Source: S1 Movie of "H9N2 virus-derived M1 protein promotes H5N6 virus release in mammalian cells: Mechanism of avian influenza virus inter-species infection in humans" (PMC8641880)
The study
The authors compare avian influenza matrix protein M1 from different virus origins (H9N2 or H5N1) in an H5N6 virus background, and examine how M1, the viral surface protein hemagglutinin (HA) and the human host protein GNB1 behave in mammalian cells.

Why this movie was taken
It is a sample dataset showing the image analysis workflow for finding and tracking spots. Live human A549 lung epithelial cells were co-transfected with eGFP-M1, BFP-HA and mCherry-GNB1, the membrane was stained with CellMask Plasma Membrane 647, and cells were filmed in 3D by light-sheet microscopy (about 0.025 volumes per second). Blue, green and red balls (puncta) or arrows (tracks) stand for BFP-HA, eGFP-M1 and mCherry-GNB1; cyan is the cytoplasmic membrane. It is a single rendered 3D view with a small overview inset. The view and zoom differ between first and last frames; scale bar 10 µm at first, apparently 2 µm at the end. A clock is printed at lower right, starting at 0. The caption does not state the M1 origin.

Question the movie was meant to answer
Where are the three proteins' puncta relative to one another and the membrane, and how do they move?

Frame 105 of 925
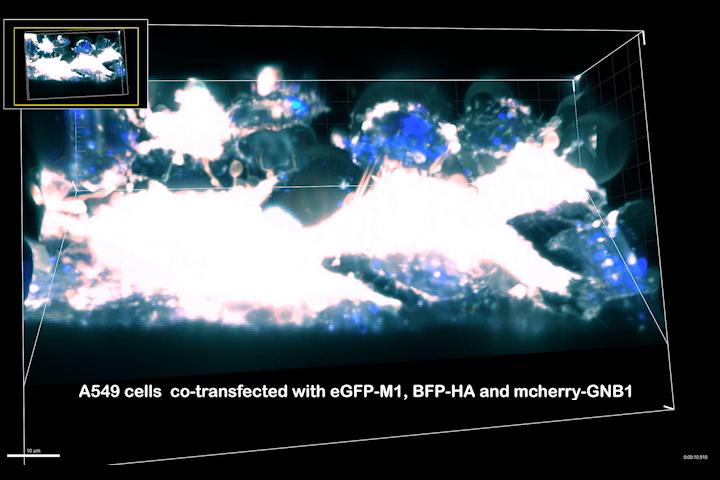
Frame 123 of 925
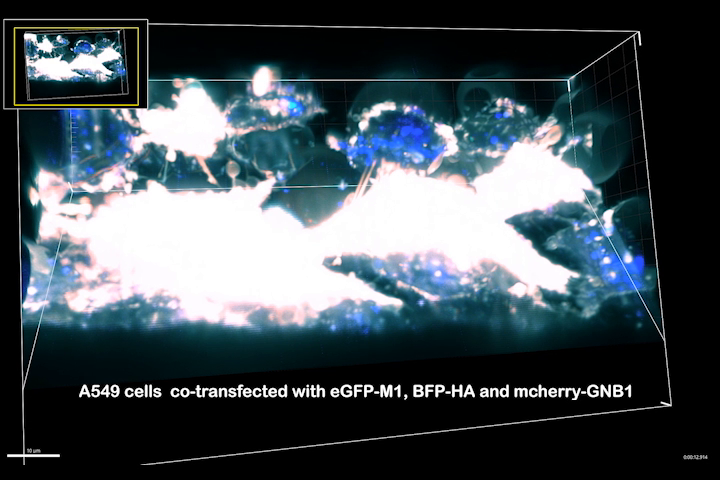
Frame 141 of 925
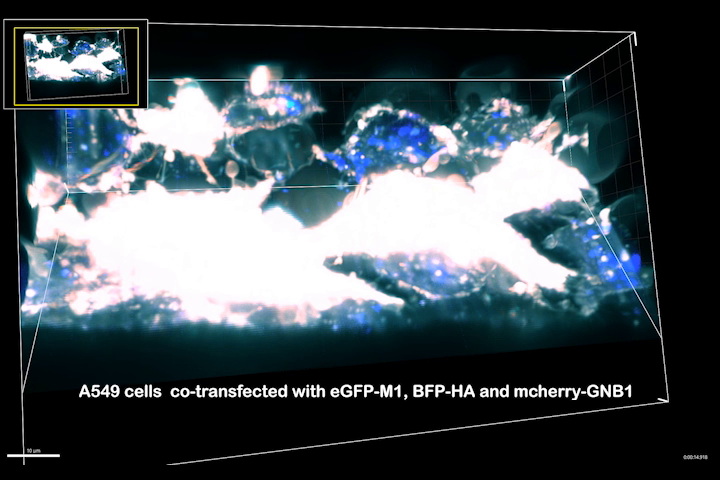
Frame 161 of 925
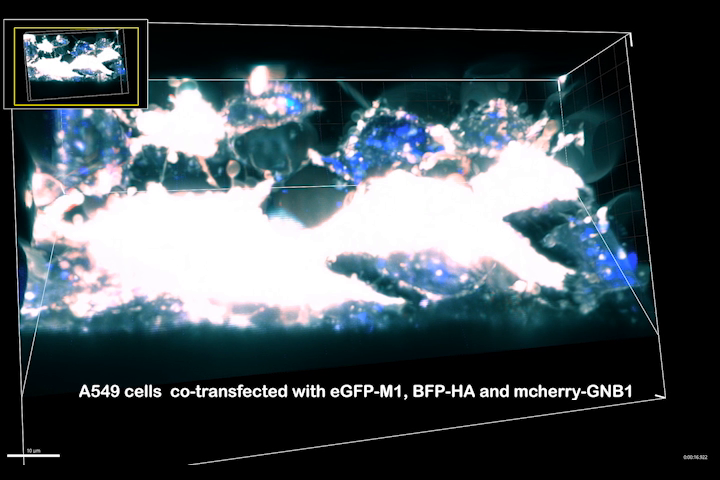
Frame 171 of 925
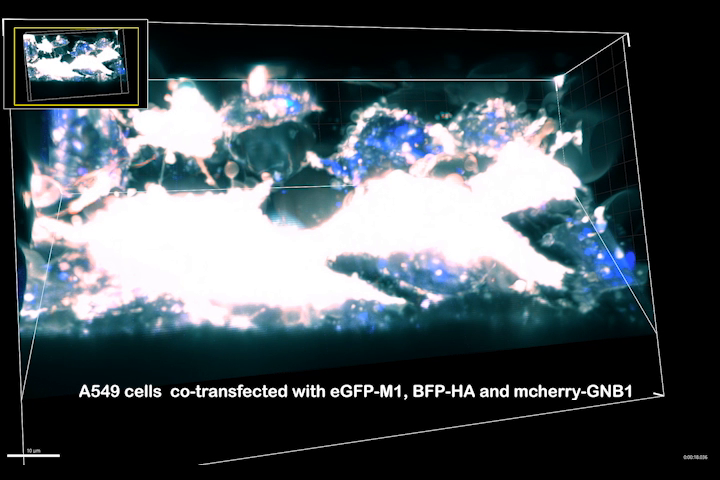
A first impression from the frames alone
Rounded cells fill with GNB1-channel signal one after the other. Seen: the right-hand cell is dim and smooth at first, becomes speckled by about frame 105, then brightens volume by volume in the mCherry-GNB1 channel until nearly saturated at frame 211. The central cell starts later. Dim areas and background do not brighten, so a display change cannot explain the rise up to frame 211; the jump at frame 212 may include one. New synthesis seems too slow (established knowledge). Inference: a staged process such as loss of membrane integrity, protein release from a bound pool, or light-induced red fluorescence, starting at a different time in each cell.

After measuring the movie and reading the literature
Rounded cells brighten in several colours during filming
During about 16 minutes of filming, three rounded cells (of five cell areas measured) turned from dim to bright and granular, not all at the same time, and not in the red GNB1 channel alone, which looks more like cells changing as a whole, perhaps through damage, than a GNB1-specific event.

Limits first. The tests that would settle this cannot be run here: raw intensity summed over each cell, a viability dye, cells without mCherry, or a lower light dose. The movie is a saturated projection.

What is seen is solid. Of five cell areas measured, three brighten in red during volumes 0-22 and two fade. The right cell departs from baseline at volume 9, the central at 15 and a left-edge cell at 16. So one cell leads and two follow together, rather than a strict chain. Brightness steps only when a new volume appears and stays level while the camera turns; empty background stays dark. The large change at frame 212 coincides with a skip from volume 22 to 35.

The label 'GNB1-channel' is too narrow. In 93%, 100% and 96% of brightening block-intervals in the central, right and left cells, green rises along with red; pure GNB1 red would not do that, and the same test does find single-colour changes elsewhere. Against a simple all-colour rise, red starts first or level in all three cells, blue lags by 5-7 volumes, and blue even fell in two early intervals. High blue baselines and fading may account for this, but I have not shown it.

The cells change shape as well. In both cells examined for it, a membrane blister grows before, or fades around, the onset, and interiors turn granular. But blisters do not predict filling: the central one was there from the start, the bottom-right region has one and fades, and S2's dome never gains red. Damage or death is my preferred reading at about 60%; its cause is untested. The added light may simply be cytoplasm collapsing into the line of sight, so one of the first reader's refutation conditions stays open.

S2 repeats it only weakly: a cell layer brightens in all colours, with fluctuations that could be focus.

The source-paper figures and passages read do not report it. Fig 3C plots M1-HA correlation over 36 frames, rising for one M1 and falling for the other. Whether shared brightening like this contributes there is untested; those cells lack mCherry-GNB1.

Multi-colour brightening under light (PMC12407279) and rounding or blebbing as damage signs (PMC8114953) are known. What remains is a caution: a sample tracking dataset includes cells that change strongly while being tracked.

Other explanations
As optical source (overlapping with the damage reading):
1. Geometry: cytoplasm collapsing, thickening or a neighbour spreading across the projected view, about 40%. For: halo fades as the central cell fills; bright cell adjoins the right one. Against: three separated cells. Deciding test (integrated volume intensity) cannot be run; the first reader's own refutation condition is thus still open.
2. Broad-band fluorescence of damaged cells, about 20%. For: similar colour of the rise in 3 of 3. Against: red leads green and blue.
3. CellMask entry with crosstalk, about 15%. For: red with cyan would fit the colour ratios. Against: HA-only view at volume 35 is bright (240 in the right cell), if HA gain was unchanged.
4. GNB1-led redistribution, about 10%. For: red onset is first or equal in 3 of 3. Against: green follows closely in >=93% of blocks.
5. eGFP turning red under 405 nm light, about 5%. Against: green rises with red here; S2 dome loses green (85 to 44) without gaining red.
6. Display or camera as sole cause, under 5% up to frame 211.
7. New synthesis, under 3% (too slow; established knowledge).

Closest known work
Nearest opened: PMC12407279, multi-colour 'white' fluorescence rising during time-lapse as a phototoxicity readout, including hamster kidney cells. Same: brightening in several channels during imaging. Differs: label-free, near-infrared pulsed laser, spot-like or field-wide.
PMC8114953 (opened): review naming blebbing and cell rounding as common phototoxicity readouts, and warning that morphology alone is limited. Same: rounding and blisters. Differs: no cell-by-cell filling.
PMC4493561 (opened): 405 nm light turns EGFP red. Differs: green falls there.
PMC5699187 and PMC10912813: search entries only, not opened.
Left as new: only the particular sequence in this dataset.

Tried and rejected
Camera rotation and global display gain to frame 211 rejected. Pixelwise colour slopes dropped: similar everywhere, including the intended GNB1-rich reference. Replaced by a block test that does detect single-colour changes. eGFP redding not supported. Unique unmixing is impossible: four channels, three display colours. 'HA rises' kept only as conditional, because HA display gain across the frame 212 cut is unverified. The claim that blister failure drives filling was dropped after the counter-examples.

